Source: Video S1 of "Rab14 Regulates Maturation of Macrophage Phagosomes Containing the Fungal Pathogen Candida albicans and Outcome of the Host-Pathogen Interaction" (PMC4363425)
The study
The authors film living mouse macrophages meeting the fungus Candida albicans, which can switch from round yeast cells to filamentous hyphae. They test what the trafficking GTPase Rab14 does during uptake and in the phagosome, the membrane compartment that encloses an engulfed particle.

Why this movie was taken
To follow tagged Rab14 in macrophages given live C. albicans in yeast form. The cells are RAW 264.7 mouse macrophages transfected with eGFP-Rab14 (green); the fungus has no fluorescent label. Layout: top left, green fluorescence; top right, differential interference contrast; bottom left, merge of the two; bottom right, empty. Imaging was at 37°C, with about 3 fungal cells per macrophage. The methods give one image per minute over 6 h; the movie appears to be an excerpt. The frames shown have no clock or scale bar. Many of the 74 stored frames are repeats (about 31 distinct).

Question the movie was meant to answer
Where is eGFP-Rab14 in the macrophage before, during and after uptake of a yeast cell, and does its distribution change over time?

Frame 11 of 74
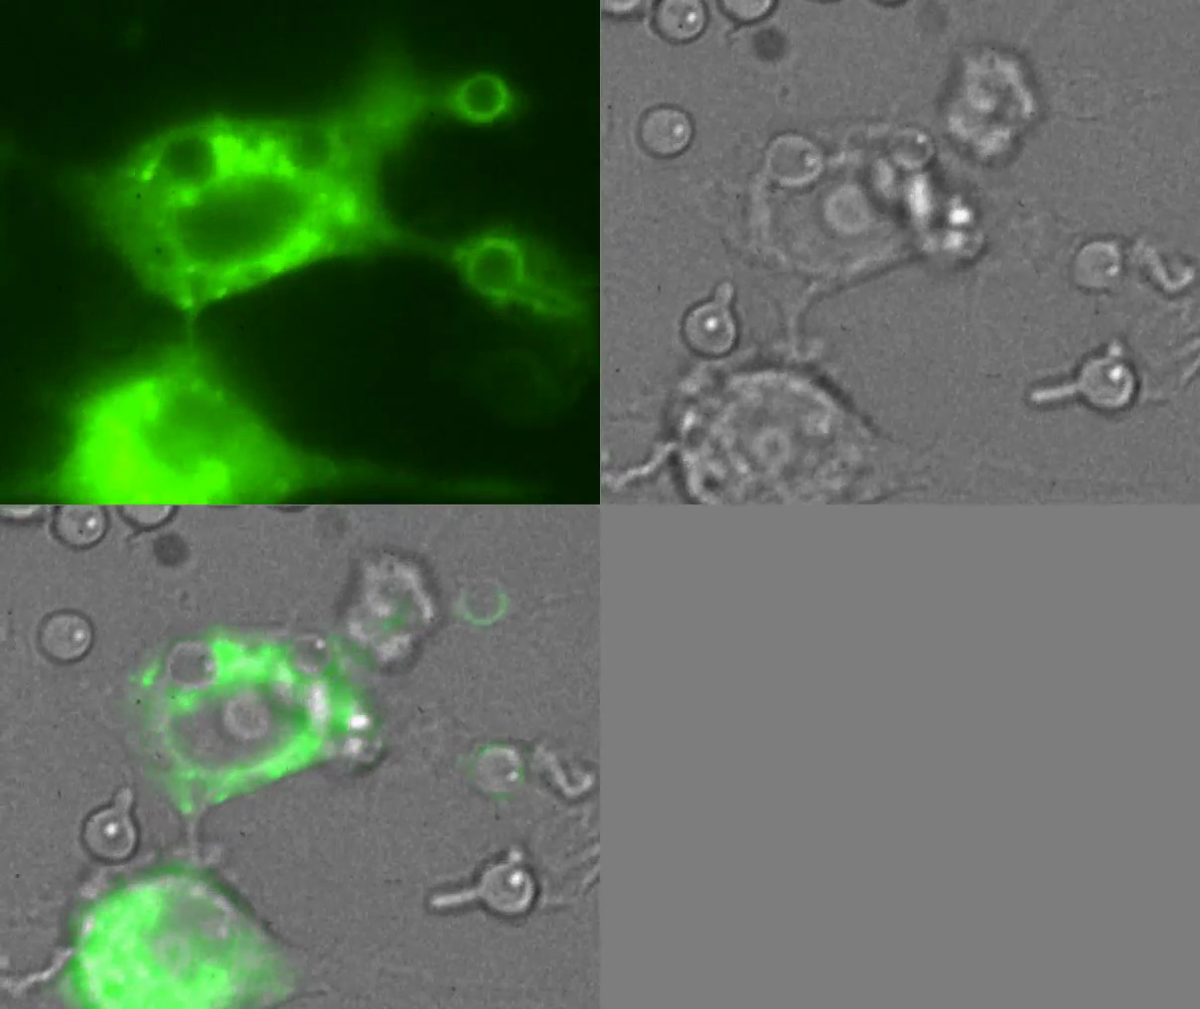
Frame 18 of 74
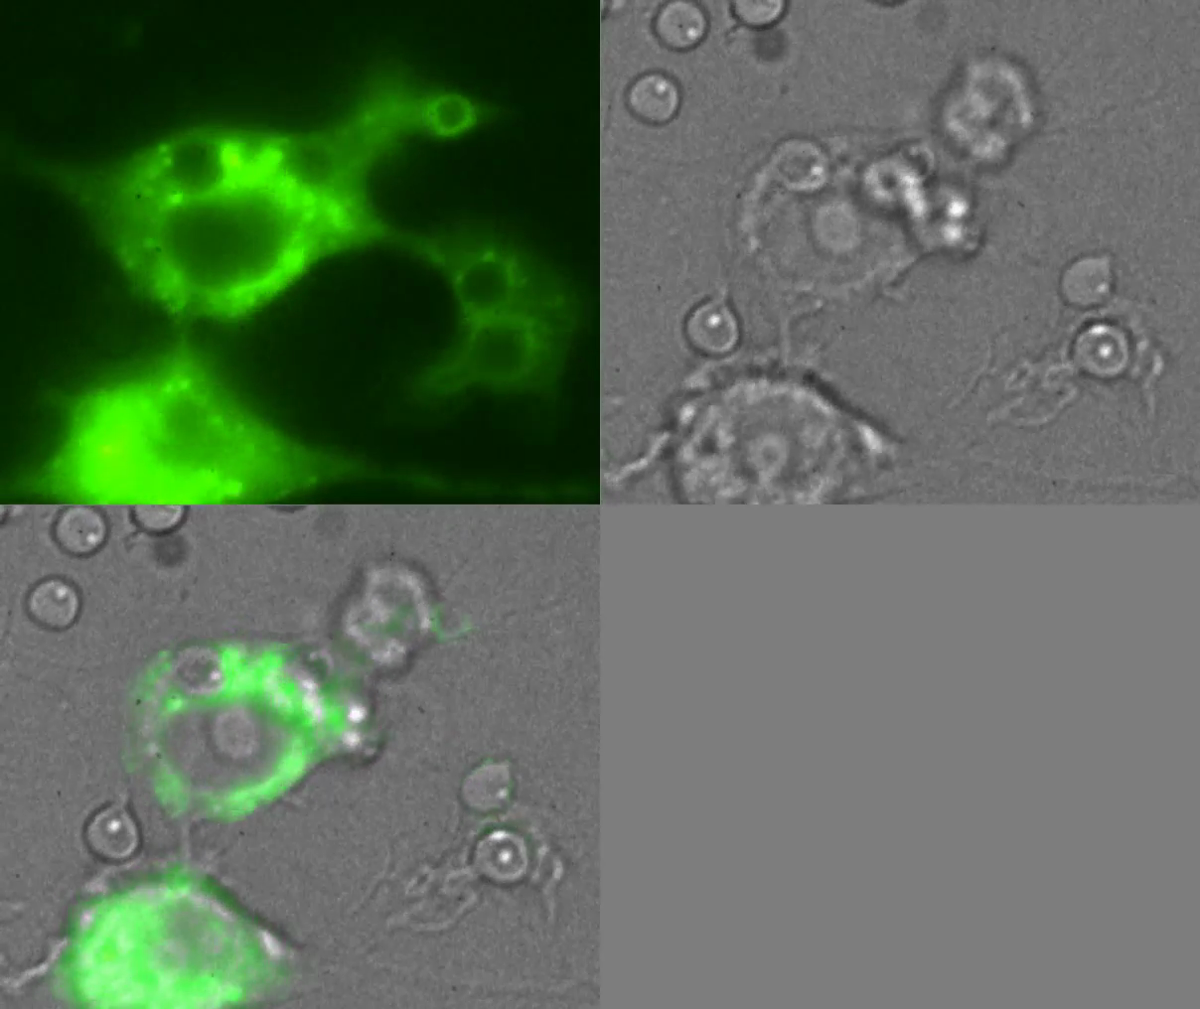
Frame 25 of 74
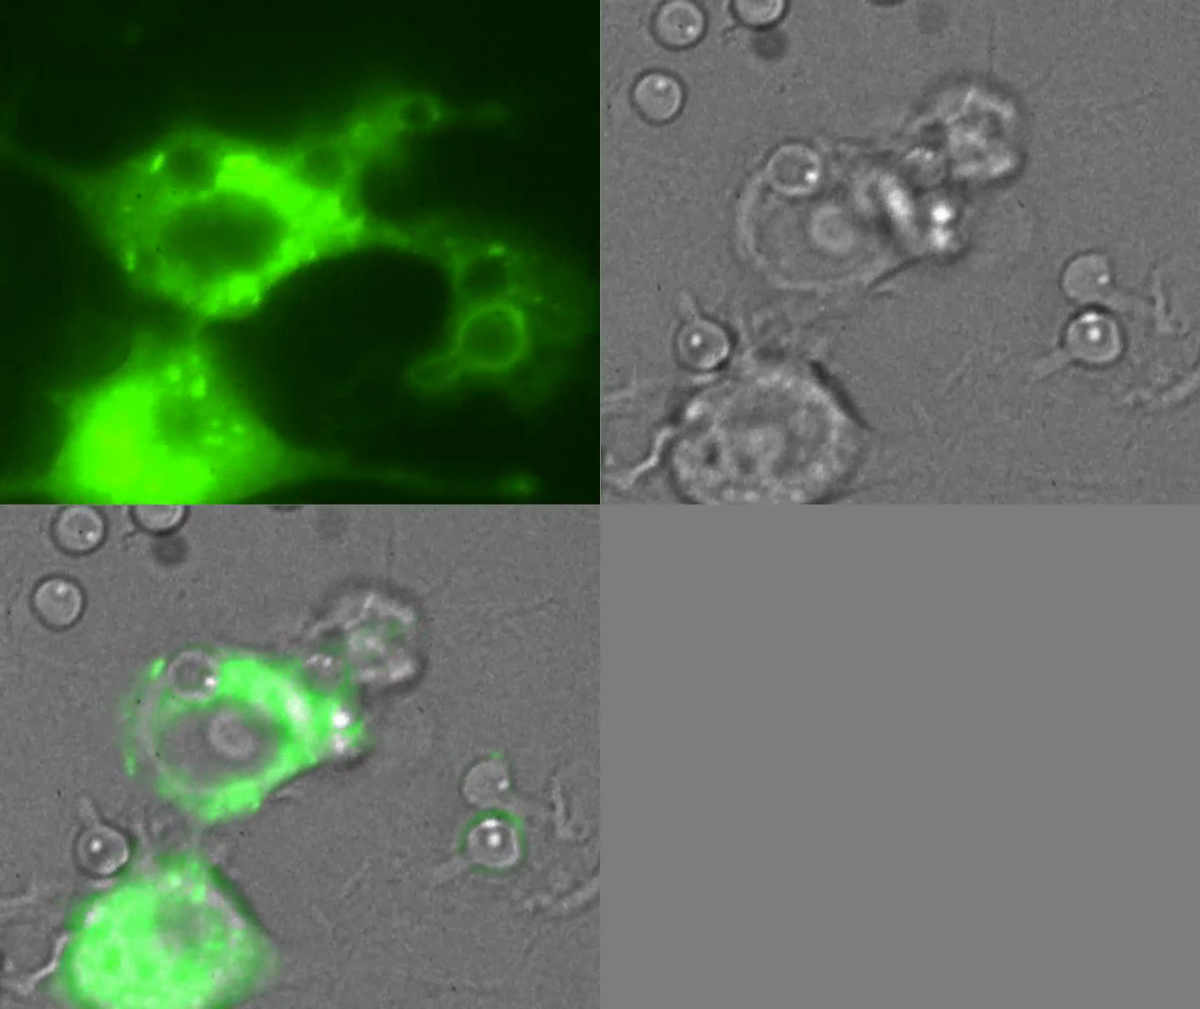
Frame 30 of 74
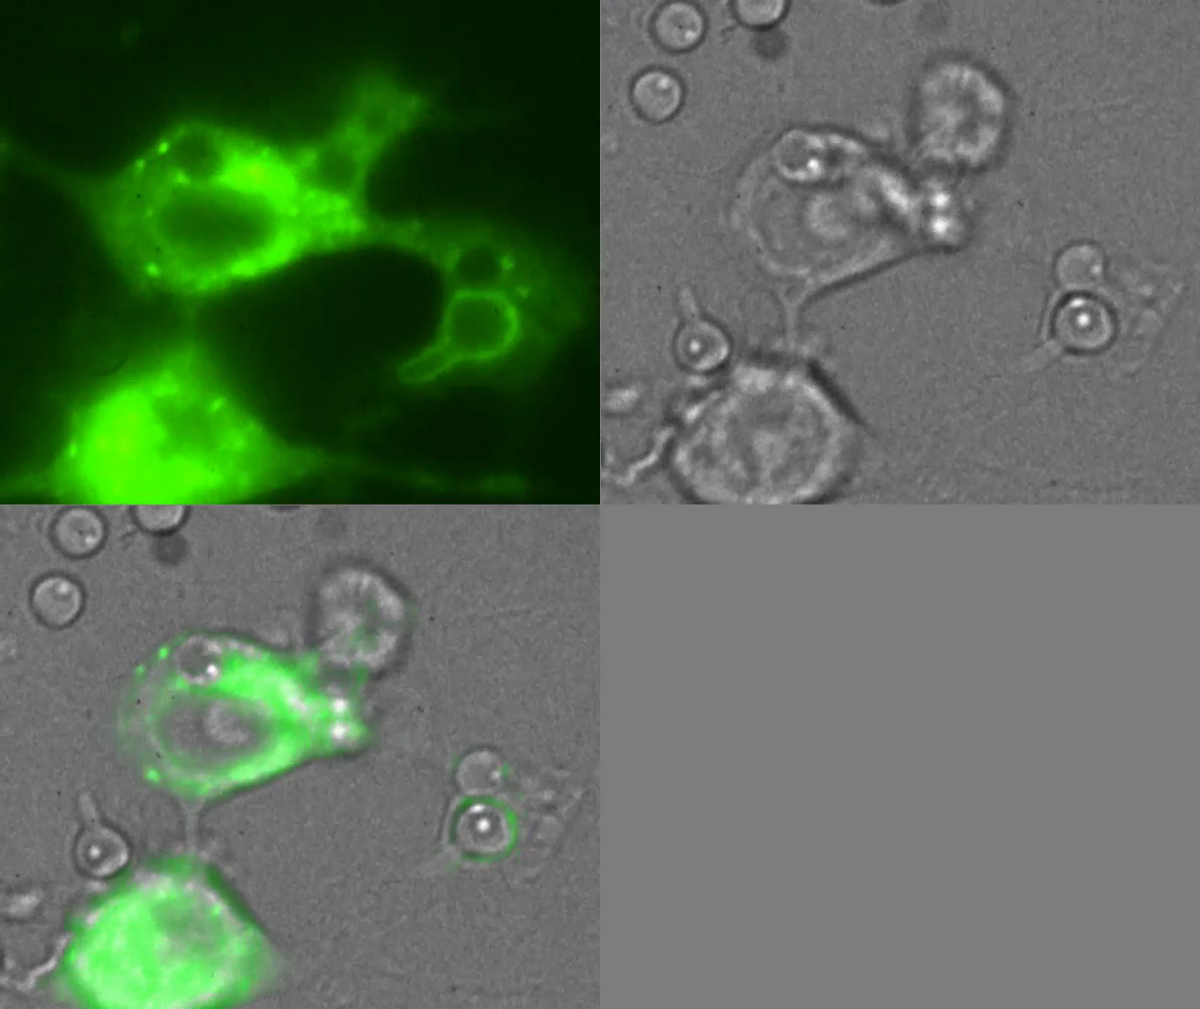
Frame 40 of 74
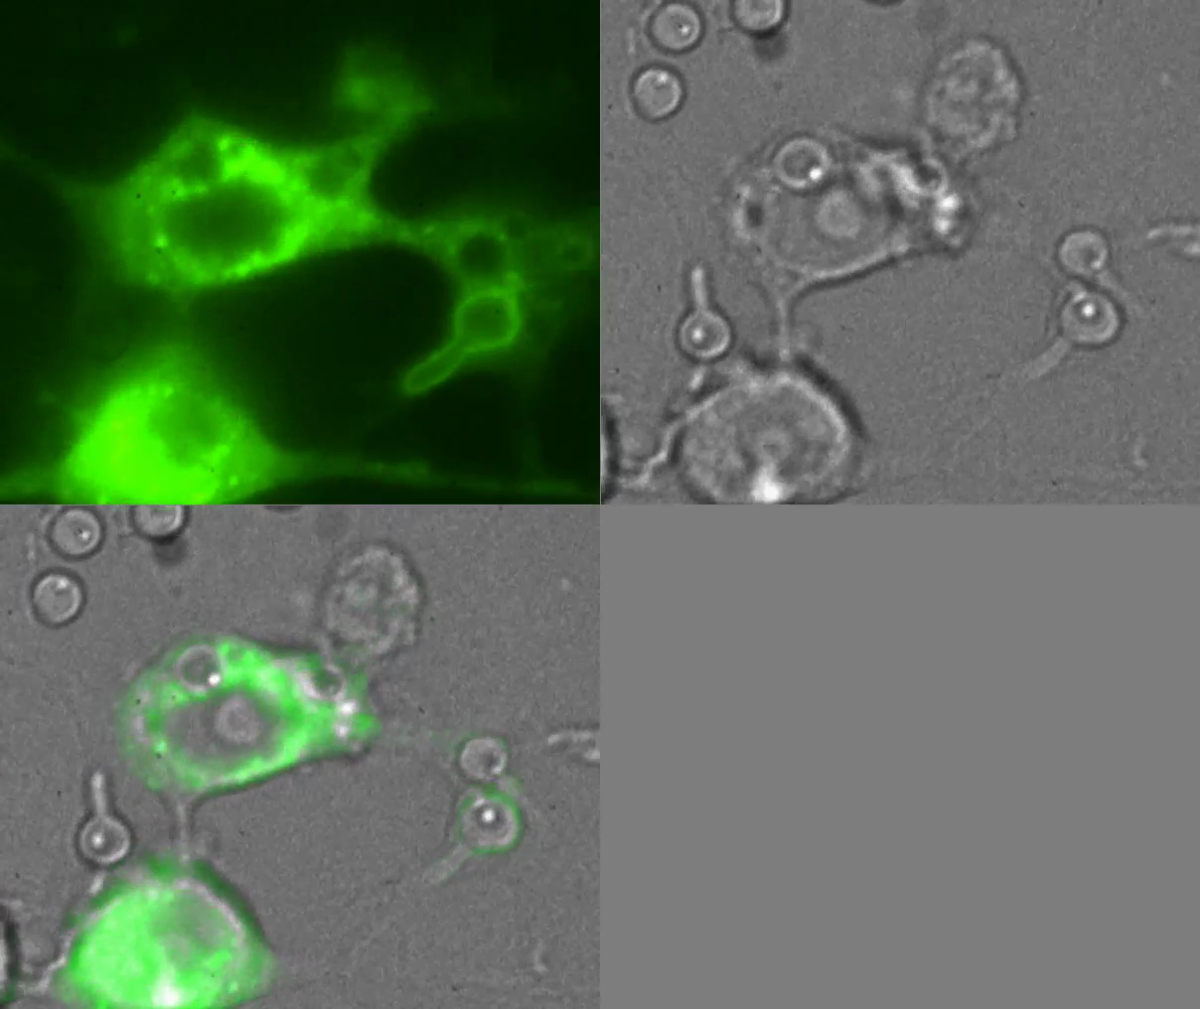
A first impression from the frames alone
Rab14 stays several times longer on the phagosome of the yeast that already had a germ tube at uptake. Seen: the first yeast's Rab14 ring forms by about frames 6-7, breaks by frame 18 and is gone by frame 25. Its neighbour, which carried a germ tube before uptake, is outlined from about frames 19-25, stays bright to about frame 52 and is mostly stripped by frame 73. Both lie in one process, so expression level and bleaching cannot explain the difference. Established in other work, as cited in the notes: late-marker acquisition is slower when Candida is filamentous at uptake. Inference: shape at entry, or late sealing of the sleeve, sets how long Rab14 stays. With one phagosome of each kind this is a lead, not a rule.

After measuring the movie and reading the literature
Known: Rab14 lingers on germ-tube Candida phagosomes
Inside one macrophage, the Rab14 coat stayed roughly three times longer around one fungus swallowed with a germ tube than around one rounder neighbour, a difference that the source paper already reports and illustrates with what look like these same two cells.

What cannot be tested comes first: no movie has a closure marker or a second germ-tube phagosome, so the proposed causes (shape at entry, late sealing) are untested.

Rab14 is a trafficking switch that coats new phagosomes briefly before late markers arrive. The first reader saw two Candida phagosomes in one macrophage process and proposed that the one with a germ tube at uptake keeps Rab14 several times longer.

The observation holds for this pair, one phagosome of each kind. After collapsing repeats there are 31 distinct images. Yeast 1 has a nearly full ring for 5 images (t3-t7), then spots. Its neighbour, carrying a germ tube about as long as its body, has one for 16 images (t9-t24) and then loses it. Signal is flat and saturation negligible, and the two change in opposite directions, so bleaching, focus and expression do not explain it. The rings exceed 56 decoy positions. The exact ratio depends on settings: small search radii shorten the germ-tube score, three settings give ties, and the loosest one reverses the order by counting noise. By eye the difference is plain.

Other movies agree as far as they go. Rings last about 7-8 images on a yeast in sm1 and about 5 in sm4, where cargo shape was not verified. Inactive Rab14 gives no rings.

This is the paper's main early result. It reports 6.0 min for yeast-form and 16.8 min for hyphal cargo, plots durations in Fig. 1D and length in Fig. 1E. Fig. 1B appears, by visual match after a quarter turn, to be this field, with arrows on this germ-tube phagosome at 3 and 15 min. The file is very probably Video S2, the hyphal example, not the yeast movie. Another paper shows a similar dependence on form at entry for Rab7.

The causal reading is only partly supported. The published association is weak (Rs = 0.35), and short germ tubes scatter widely. In this same cell, two of two ringed vacuoles with no visible fungus kept Rab14 for about 10-12 images, so a long stay does not need a germ tube. The authors name growth and wall composition as unexplored causes.

One detail goes beyond the text read. Yeast 1 shows a filament after losing Rab14, and no clear ring returns by eye. Its ring score rises again to 0.69-0.79 late on, probably from neighbouring vesicles, and a germ tube out of plane at uptake is possible. With one phagosome this is a weak inference.

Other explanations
1. Ordinary phagosome-to-phagosome variation (about 0.3 as sole cause of this pair). For: n = 1 each, scatter in Fig. 1E, the two other long rings. Against: the published class means differ (P <= 0.001).
2. Late sealing of the sleeve (about 0.25 as contributor). Test needed: a closure dye or surface antibody; absent, so it cannot be run. For: incompletely sealed tubular phagosomes are described in an abstract (PMC5897098); ruffles surround the fungus at about t6-t13. Against, by eye in widefield only: the sleeve outlines the tip by about t14 while the ring lasts to t24.
3. Continued growth or hyphal wall composition. The authors name both and say they were not explored. Weakly against growth alone: yeast 1 extends a filament without a clear ring returning. Untested.
4. Bleaching, focus or expression (<0.05): flat signal, one cell, opposite time courses.

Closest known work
PMC4363425 (opened): the same result and, by visual match, the same two fungi; differs only in pooling many phagosomes. Nothing substantive is left as new. PMC4324242 (opened): Rab7 arrives at 27 +/- 11.3 min (wild type taken up as yeast), 28 +/- 20.2 (yeast-locked) and 59 +/- 38.8 min (hyphae already formed); the same dependence on form at entry, a later marker. PMC5897098 (abstract only): incompletely sealed tubular phagosomes on hyphae. PMC6134096 (opened, no match for Rab14): by its abstract, hyphal expansion damages phagosomes.

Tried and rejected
Bleaching or saturation as cause (rejected). Repeated frames inflating durations (collapsed). Decoy control and 27 settings for the ring score: exact ratio not robust, as stated. Automated scoring in sm1 (stays near 1.0 even when the ring is broken by eye; not used). Small-ring scores in the main movie are erratic (0.54-0.98), so its duration is by eye. Treating the two fungus-free rings as yeast phagosomes (no refractile body in DIC; perhaps macropinosomes, or a fungus out of focus). Three searches beyond the source yielded the papers listed (a check gave nothing relevant).

